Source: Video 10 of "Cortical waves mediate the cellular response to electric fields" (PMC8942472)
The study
The authors electrofuse Dictyostelium discoideum cells into giant cells, up to ten times the diameter of a single cell, so that actin activity at the cell surface can be followed separately from movement of the whole cell. They film them in constant electric fields, on flat or nanoridged surfaces.

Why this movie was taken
It is the flat-surface case, imaged at the basal membrane (the side touching the surface). Cells express limE-RFP (shown in grey; brighter where there is more filamentous actin). The electrotaxis experiments used aca-null cells, which do not relay chemotactic signals, starved for 2 h. Unfused single cells can also be in view. Spinning-disk confocal, one image every 10 s; printed clock in min:s, to about 63 min. Scale bar 10 µm. By the caption, a 20 V/cm field is applied at 10 min with the cathode (−) at left, and reversed at 30 min; the printed label gives the field state, with + and − marking its direction.

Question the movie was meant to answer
What do actin at the basal membrane and the giant cell as a whole do before the field, during it, and after it is reversed?

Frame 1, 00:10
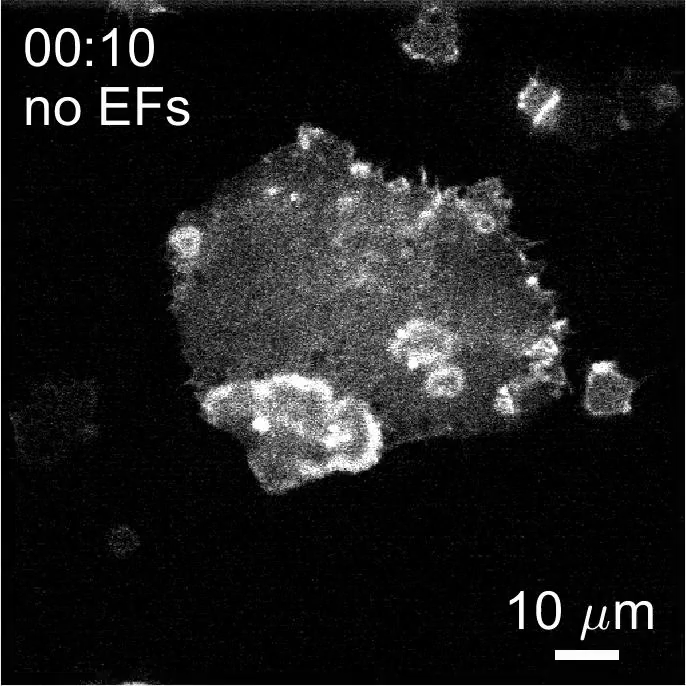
The giant cell, made by fusing many Dictyostelium amoebae, presses a basal membrane about 60 µm across against the flat surface, while unfused neighbours span only 7-10 µm. LimE-RFP binds filamentous actin, so bright zones mark where the cortex is heavily polymerised. In Dictyostelium, other work shows that this cortex is excitable: Ras and PI3K activity triggers branched actin assembly through Arp2/3, positive feedback spreads it, and slower inhibition shuts it down behind, so actin travels as bands or rings. A wave that reaches the cell edge can push it outward. In a small cell, wave and protrusion are hard to separate; here there is room to watch waves apart from the cell's movement. The experiment asks whether a field biases where waves arise and travel, and whether the whole cell follows.

Without a field, the cortex is already active at several separate sites. The largest is a scalloped, bright-rimmed actin zone in a lobe at one margin, probably several merged wave fronts. Smaller rings sit inside the basal area and at other edges; some could be macropinocytic cups. Short spikes, probably filopodia or retraction fibres, fringe another margin, and the dim cortex between is quiet. No single front dominates, though one frame cannot show direction of travel.

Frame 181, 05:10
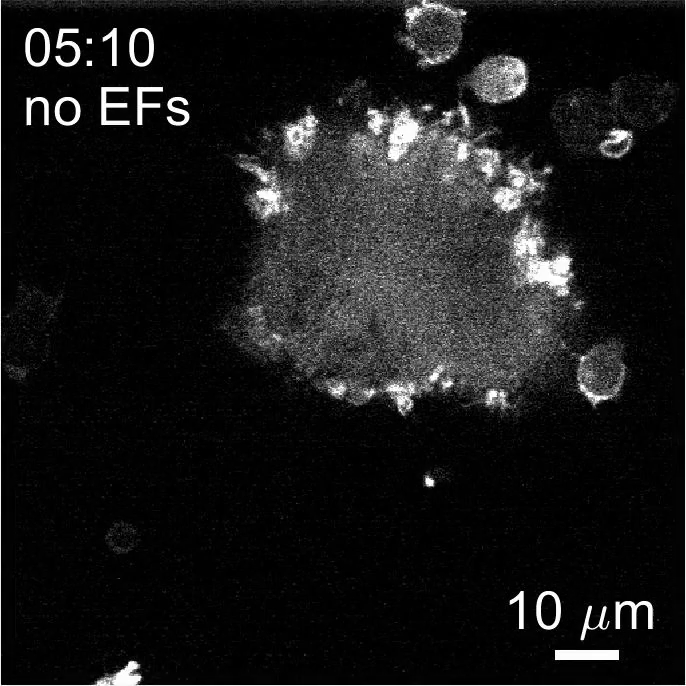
Still without a field, the giant cell's broad basal waves spread and fade from the section, and lateral actin tufts come to dominate the picture. The two interior limE-RFP rings become one elongated ring by about 01:00, then spread toward the nearby margin as a fainter band. This favours basal waves over macropinocytic cups for those rings. The large zone opens into a dimmer ring and then a band, and both are gone from the section by 02:30. The lobe that held the large zone pulled in as its wave faded, as expected if wave-driven actin had been supporting it.

Afterwards the interior looks quiet, while compact patches and small rings crowd the margin, most densely along the top and the side that will face the anode. They are probably ruffles, cups or small protrusions on the cell's flanks rather than a new wave pattern: a dorsal section of this same cell already shows such tufts at 00:10, while the basal membrane carries its waves. The section has evidently climbed above the contact, since neighbours look rounder and the giant cell's outline blurs, so its apparent shrinkage to about 50 µm need not be real and basal waves may continue unseen. The actin visible here favours the future anode side, not the future cathode.

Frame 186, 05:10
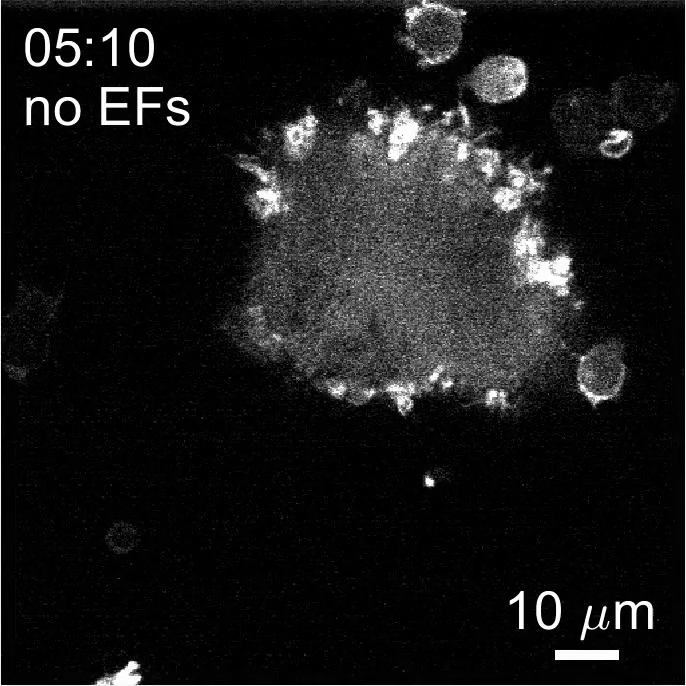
The giant cell shows no new behaviour here: both frames carry the same clock, 05:10, and every limE-RFP patch along its margin, as well as the actin rim of each unfused neighbour, is unchanged. Because the printed time has not advanced, this is the same moment seen again and not evidence that the cortex has paused or that the marginal patches are stable. Actin assemblies like these normally turn over within tens of seconds to a few minutes in Dictyostelium, so an identical pattern is what a repeated time point would give.

The field comes on only at 10 min. Nearly five minutes remain, long enough for the excitable cortex to rearrange, so the baseline must be judged from the frames just before the switch.

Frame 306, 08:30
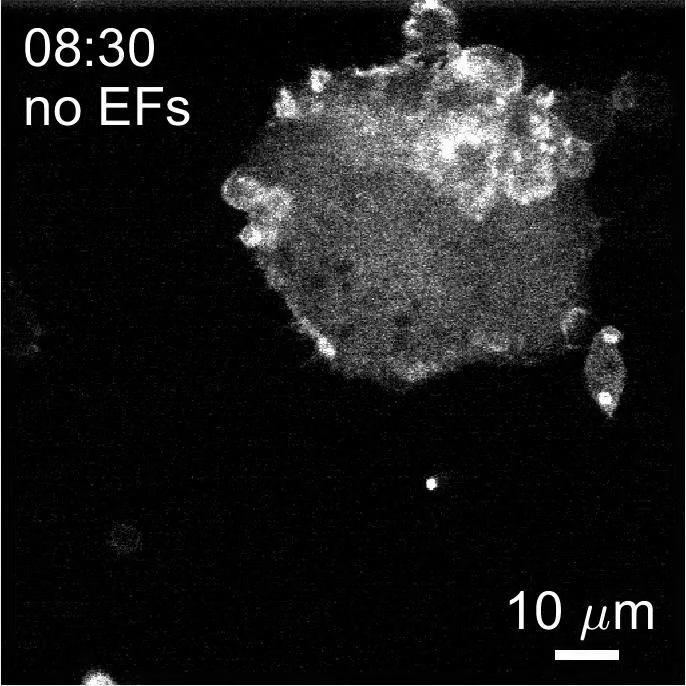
Without a field, the giant cell is running broad, self-organised actin waves. Ring-shaped limE-RFP fronts on several margins come into view together at 05:20, within one 10 s step in which the round neighbours also turn flat and spiky. The section has returned to the basal membrane, so these waves were already running. One near the future anode side closes into a ring about 14 µm wide by 06:20, then breaks up. Elongated rings follow farther inward by 07:30, and activity gathers in a clustered zone toward the upper, anode-facing margin. Wave ring splitting also occurs on the opposite side, where one elongated ring gives two by about 06:40. These weaken, and the lower part of that margin flattens and draws in. This fits an excitable cortex in which fronts probably re-ignite recovered membrane while refractory areas go quiet. The latest bias is not toward the future cathode, although the section begins to blur again by 08:20, so late fading and shrinkage may be overstated.

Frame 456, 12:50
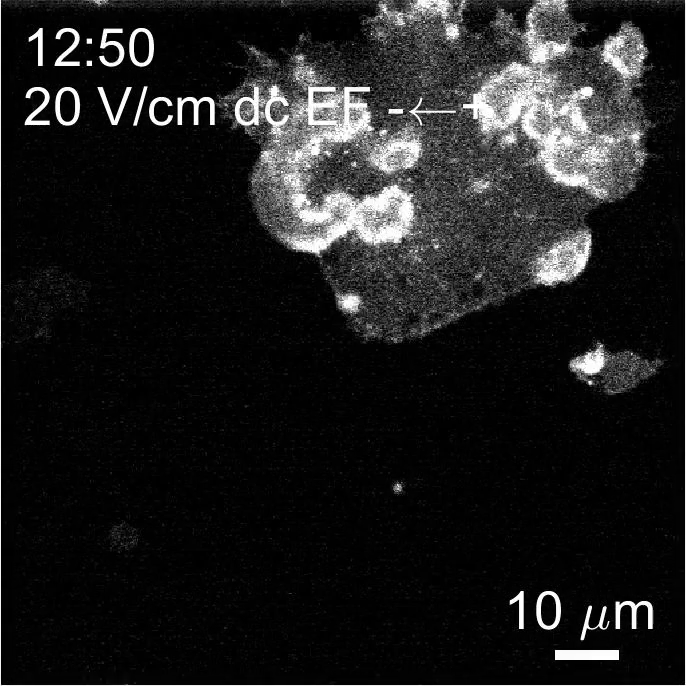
In the first minutes of the field, the giant cell carries strong actin waves on both its cathode-facing and its anode-facing sides, so it is not polarised. Just before the field, activity was biased toward the anode: two large limE-RFP rings stood there at 09:10, while the opposite rings had faded. From 10:00 to 12:40 these rings blur away, leaving mainly marginal tufts around a featureless interior; this is what a dorsal section of the same cell looks like, so the basal cortex was probably not quiet but out of focus.

Within one 10 s step, at 12:50, a scalloped wave front about 17 µm across fills a bulging cathode-side lobe, with small rings behind it, and an equally large zone stands on the anode side. Neither could have grown that fast; the section returned to the contact and revealed them. How the basal cortex responded to the field's onset is therefore unseen, and the cathode-side zone may or may not owe anything to the field.

The lower margin, with little actin, has drawn in. A nearby single cell now has its brightest actin facing the cathode, consistent with Dictyostelium's known cathodal electrotaxis [PMC6679393], though it has not clearly migrated.

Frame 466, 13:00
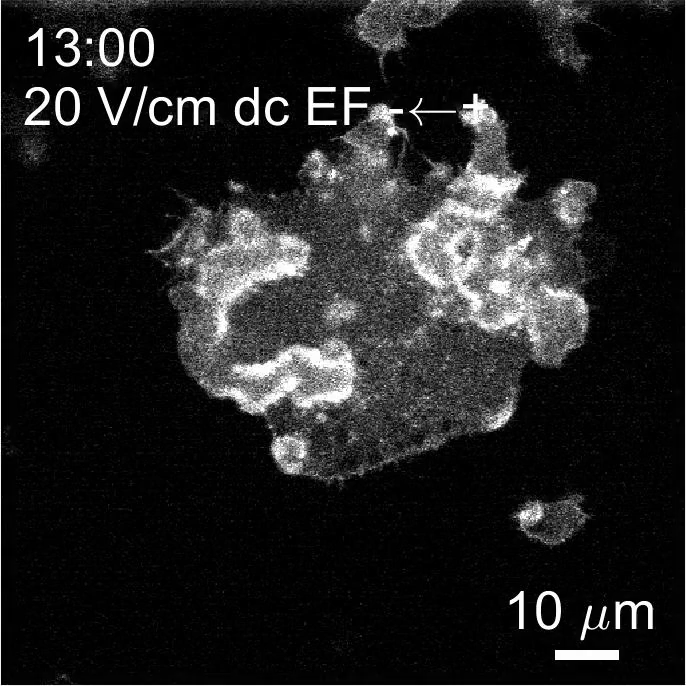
The giant cell's actin fronts are remodelling on both its cathode- and anode-facing sides, with no single cathode-directed front yet. The apparent jump of about 25 µm is a stage move, since the unfused neighbour shifts equally.

Allowing for that, the cathode-side wave front opens outward: its inner limE-RFP border lies about 3 µm nearer the margin, the dim area behind it widens, and the edge bulges about 2 µm toward the cathode. The dim cortex is probably refractory membrane left by the wave. Just below, the separate ring has stretched into a wavy band, while the small interior ring has faded to a faint patch.

On the anode side, the zone breaks into nested arcs, one perhaps 2 µm further inward, and a lower lobe extends slightly. The actin patch at the lower anode-side corner shrinks to a thin crescent, and that edge draws in.

This is a lot of change for 10 s, so repositioning may have hidden extra time; I would not calculate wave speeds here. The single neighbour keeps its actin cathode-side but shows no clear migration.

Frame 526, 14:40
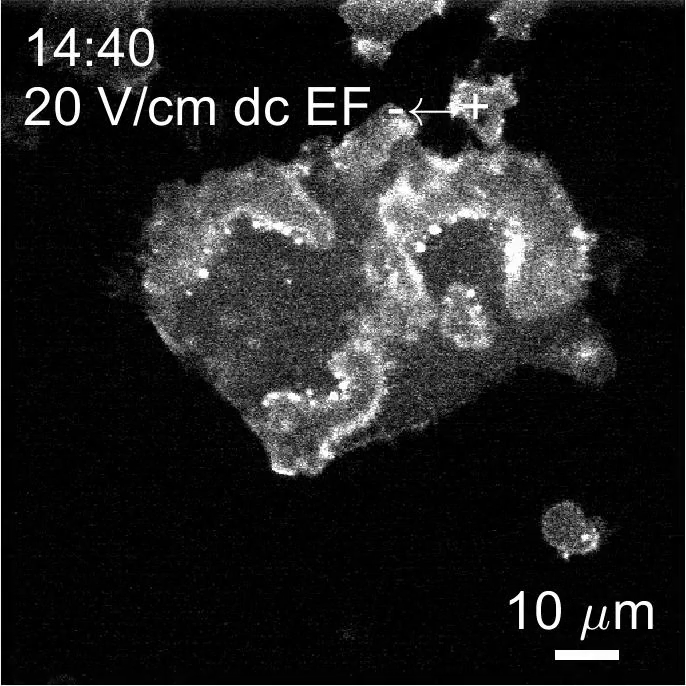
The giant cell's actin waves now mature into broad fronts that run outward on both the cathode- and anode-facing sides, so nearly five minutes into the field it is still not polarised. The cathode-side limE-RFP zone sweeps toward the margin and leaves widening dim cortex behind it; that margin advances about 4 µm as a smooth sheet. On the anode side, the small hole in the nested arcs opens to about 12 µm while the upper margin fills out. One arm heads toward the cathode, and a ring-like patch splits off below. The lower band moves outward and merges with the marginal ring there.

Bright puncta line the trailing borders of these fronts, perhaps actin foci left as the wave network disassembles. The lower anode-side margin, lacking a wave, retracts several micrometres, which supports wave-driven protrusion.

The single neighbour rounds up and shifts its brightest actin to the anode side, so its earlier cathode-facing patch was not evidence of stable electrotaxis.

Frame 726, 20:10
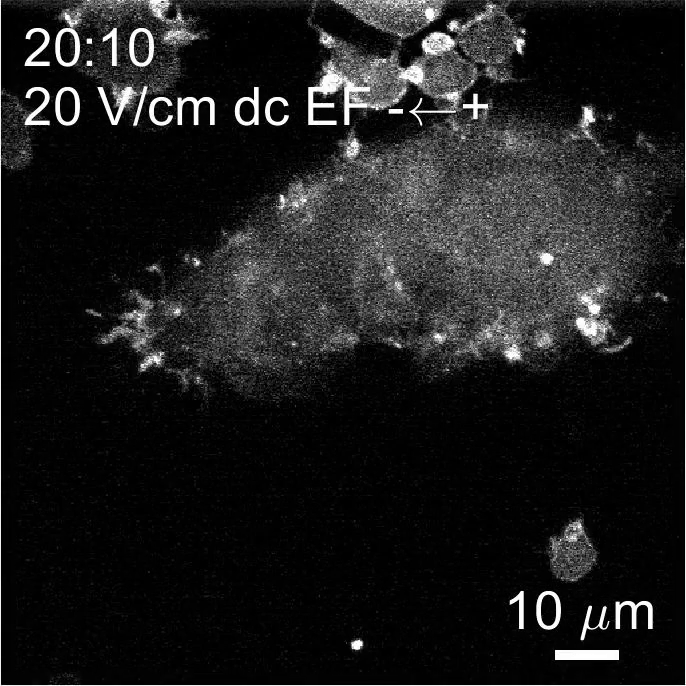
The giant cell spreads along the field axis while its broad waves collide, break up and then slip out of the section. The cathode-side wave is almost spent at its edge by 15:40, while limE-RFP bands from both sides crowd together mid-cell, join and are mostly gone by 17:30. This fits excitable fronts that cannot cross each other's refractory membrane. New rings rise in the dim area behind the anode-side wave, as expected once cortex recovers. From 18:20 an elongated front, its puncta trailing on the anode side, moves roughly 7 µm cathodeward and fades to a streak. It may be field-biased, but one front could also follow where membrane had recovered.

The spreading is not directed: the cathode tip gains about 6 µm with tufts of spikes, while the anode end gains at least 10 µm and reaches the edge of the view. The lower margin retracts. Rimmed neighbours and blurred giant-cell edges show that the section climbs above the contact, clearly by 19:20, so the quiet interior and the marginal spikes at 20:10 probably belong to the flanks, and basal waves may continue beneath. The single cell repeatedly redirects its actin without moving cathodeward.

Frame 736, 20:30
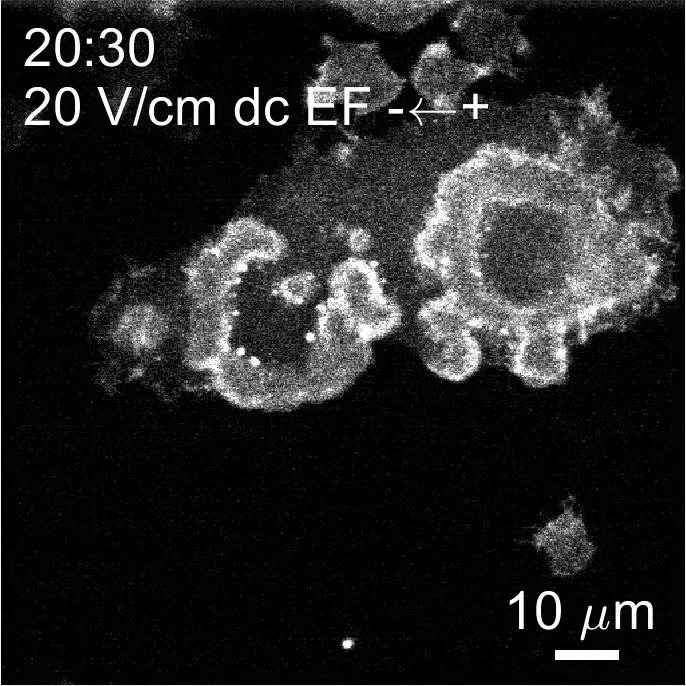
Two large actin wave systems occupy the giant cell's basal cortex, one in each half, so ten minutes into the field it has not settled on a single cathode-facing front. They appear between 20:20 and 20:30, too fast for bands 30-40 µm across to grow at the roughly 0.1-0.3 µm/s typical of Dictyostelium waves. The neighbours simultaneously lose their bright rims and look flat and spiky, so focus has returned to the basal membrane and the waves were probably already there.

In the cathode half, a horseshoe of limE-RFP encloses dim cortex dotted along its border with bright actin puncta. In the anode half, a nearly closed ring surrounds a dim core about 14 µm wide. Both cores are probably refractory membrane left by expanding fronts. Rounded, actin-rimmed lobes bulge from the lower margin, consistent with waves pushing the edge, while the cathode tip holds only a faint patch.

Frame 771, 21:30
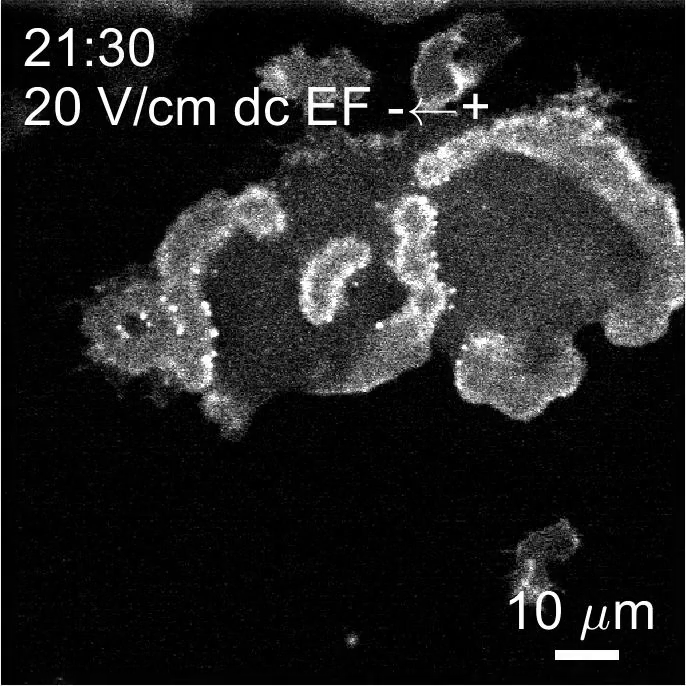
The giant cell's two wave systems now expand, break up and reconnect, so the cortex still supports fronts toward both electrodes. The anode-side ring widens its dim core from about 14 to 30 µm. Its trailing border moves roughly 12 µm toward the anode but only 6 µm toward the cathode (about 0.2 and 0.1 µm/s), the opposite of a simple cathodal speed bias. The cathode-directed arc was probably slowed by refractory cortex around the other system. It breaks into segments, one of which joins the lower mid-cell band, while a crescent splits off in between.

On the cathode side, the horseshoe's outer arm advances 4-5 µm and pushes that margin out. The tip patch grows into a broad actin zone, merges with the arm and opens a small dim hole. The two lower lobes fuse and extend about 5 µm, while the neighbouring margin draws in as its actin fades, again supporting wave-driven protrusion.

The single cell stretches and shifts its brightest actin to its lower, cathode-facing end, too briefly to call electrotaxis.

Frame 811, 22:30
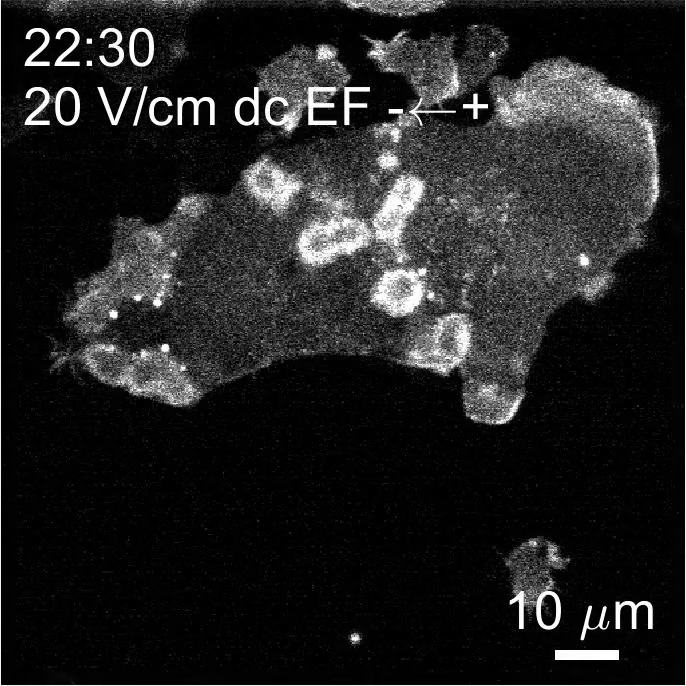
The giant cell's two broad wave systems break into smaller actin assemblies, and its margins pull in where the waves fade. The mid-cell band first narrows, then by 22:10 pinches into separate bright rings about 6-9 µm across that hardly travel within this interval. Refractory cores on both sides may be holding them, though some may be becoming macropinocytic cups. Faint limE-RFP speckles appear in the dim cortex on their anode side, perhaps its first recovery. In the cathode half, the arm sheds a ring, and the hole in the tip zone opens into the dim core, dividing the actin in two.

The anode-side arc breaks from the mid-cell fronts and spreads outward, pushing the upper margin out several micrometres. Farther round it thins to an edge line, and that flank, which had reached the edge of the view, draws in at least 3 µm after 22:10. The lower corner lobe collapses, and its larger neighbour narrows to about 9 µm, keeping actin only at its tip.

With the cathode tip advancing 2-3 µm, this hints at a cathodal shift, but the extending upper anode margin means polarity is still unresolved.

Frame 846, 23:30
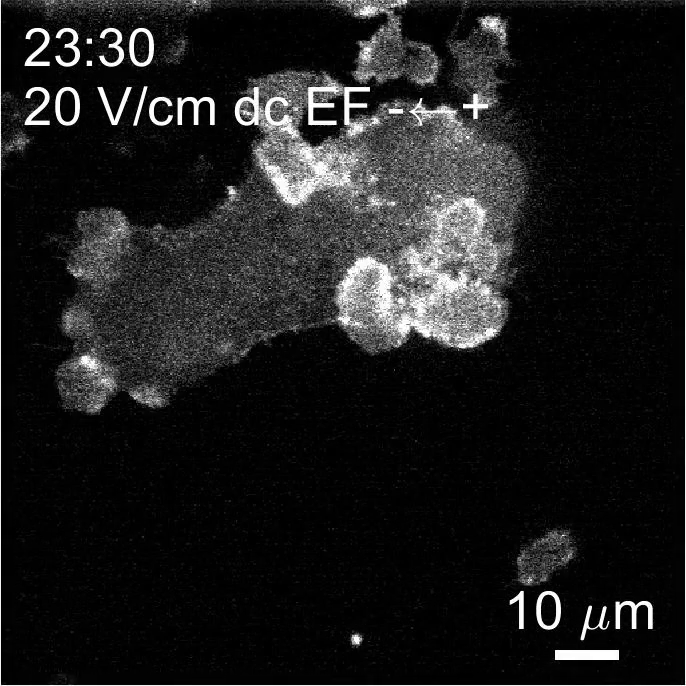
The giant cell now pulls in its anode end, the first strong whole-cell asymmetry along the field. After the anode-side wave fades to a thin limE-RFP edge, that margin withdraws about 20 µm, more than half within the first 20 s and then more slowly. Without a wave to hold it out, the rear was probably drawn in by myosin II-driven contraction and loss of adhesion. A dorsal section of this cell shows the same withdrawal, so the whole flank moves, not just the contact. The very tip at the cathode stays nearly in place, but the shoulders above and below it advance about 6-7 µm, turning a pointed end into a blunt one rimmed with rounded actin lobes. The rear thus moves much farther than the front.

Its strongest actin is nevertheless still in the anode half. Two mid-cell assemblies fade, but the lower rings enlarge, reach the lower margin and bulge it as lobes 12-15 µm across. The speckles in the dim cortex grow into patches, then a new ring, supporting recovery from refractoriness. The brief extension of the upper anode margin is also lost, so a wave there did not secure lasting protrusion.

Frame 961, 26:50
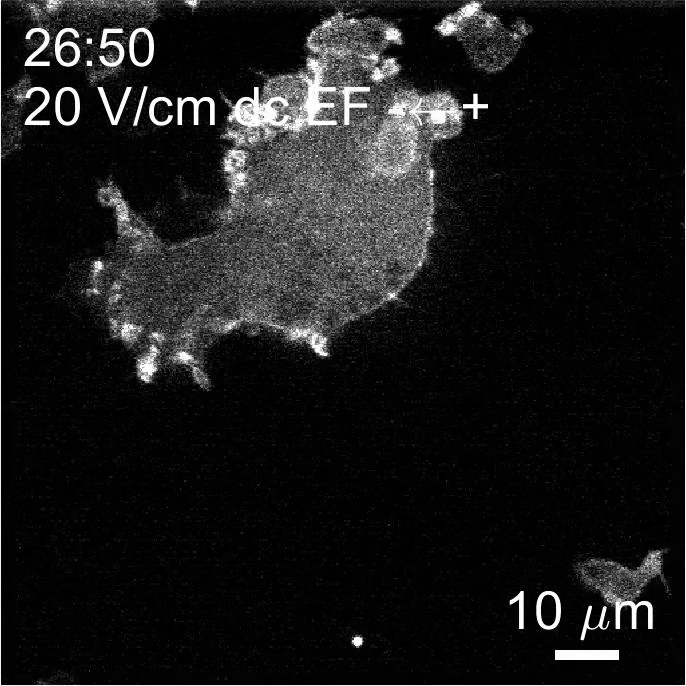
The giant cell contracts, mainly from its anode side, while its broad basal waves shrink and leave the section. The lower limE-RFP rings first merge and widen, pushing a narrow lobe toward the anode by 24:40. Behind them, dim cortex opens and their brightest fronts turn inward. They shrink to one ring by 25:40, and only a patch near the upper anode corner remains at 26:50. Fronts may have run into refractory cortex, but the section is climbing above the contact again, as marginal tufts and a featureless interior show, so basal waves may be hidden rather than extinguished.

The lobe collapses by 25:10 and the anode flank withdraws about 13-20 µm, slowing later. It stands at the same place in a dorsal section of this cell, so this withdrawal is real. Its spikes are probably retraction fibres still attached to the surface. The cathode end also pulls in, about 3-7 µm at the tip and more at its lower corner, though the higher section may exaggerate this. Compact actin tufts gather along its margin and could be small protrusions or cups. The cell's middle thus shifts toward the cathode through rear withdrawal, without the front advancing.

The isolated single cell moves about 11 µm toward the anode, so it gives no support for cathodal electrotaxis here.

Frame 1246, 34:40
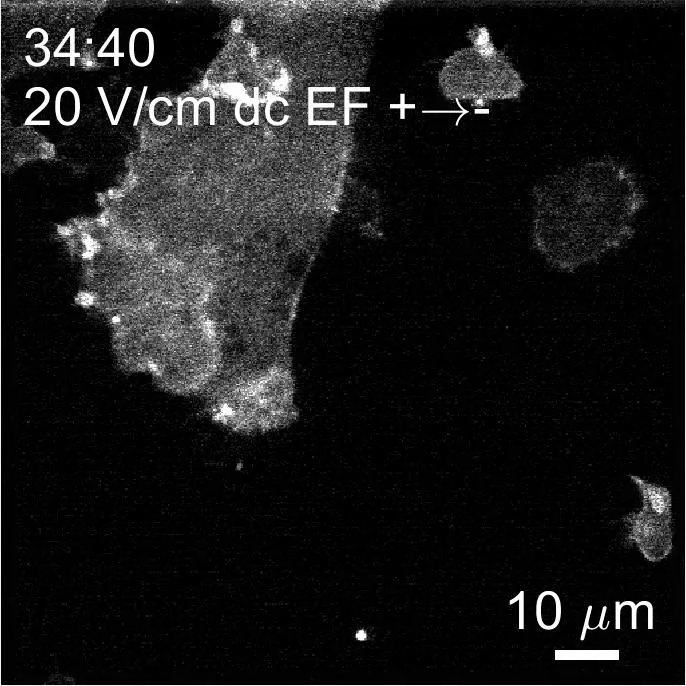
The giant cell reaches its clearest cathodal polarity, begins to migrate that way, and keeps going after the field reverses. By 29:30, limE-RFP tufts line the cathode-facing and lower margins, the concave notch on the cathode side fills in, and the anode flank is a smooth, thin edge. This section lies above the contact, so the tufts are probably ruffles or cups on the flanks. From about 29:00 front and rear shift together toward the old cathode, roughly 11 µm by 34:40, with no pause at 30:00, while debris on the glass stays put. The flank that now faces the new cathode stays quiet and withdraws about 15 µm over the interval, two-thirds of it after reversal. Established contractility there, probably myosin II-based, may carry the old polarity on; in single cells, full reversal takes 8-10 min [PMC6679393].

At 31:00 focus returns to the basal membrane and many rings appear at once in the lower basal area, including a scalloped zone in the lower corner facing the new cathode; their onset is unseen. They fragment by 33:30, leaving a faint front and a lower patch by 34:40. Meanwhile the cell lengthens across the field until its upper end leaves the view.

The isolated single cell moves about 7 µm toward the old cathode, then, after reversal, at least 12 µm toward the new one by 33:20. This is the first good hint of electrotaxis in that cell.

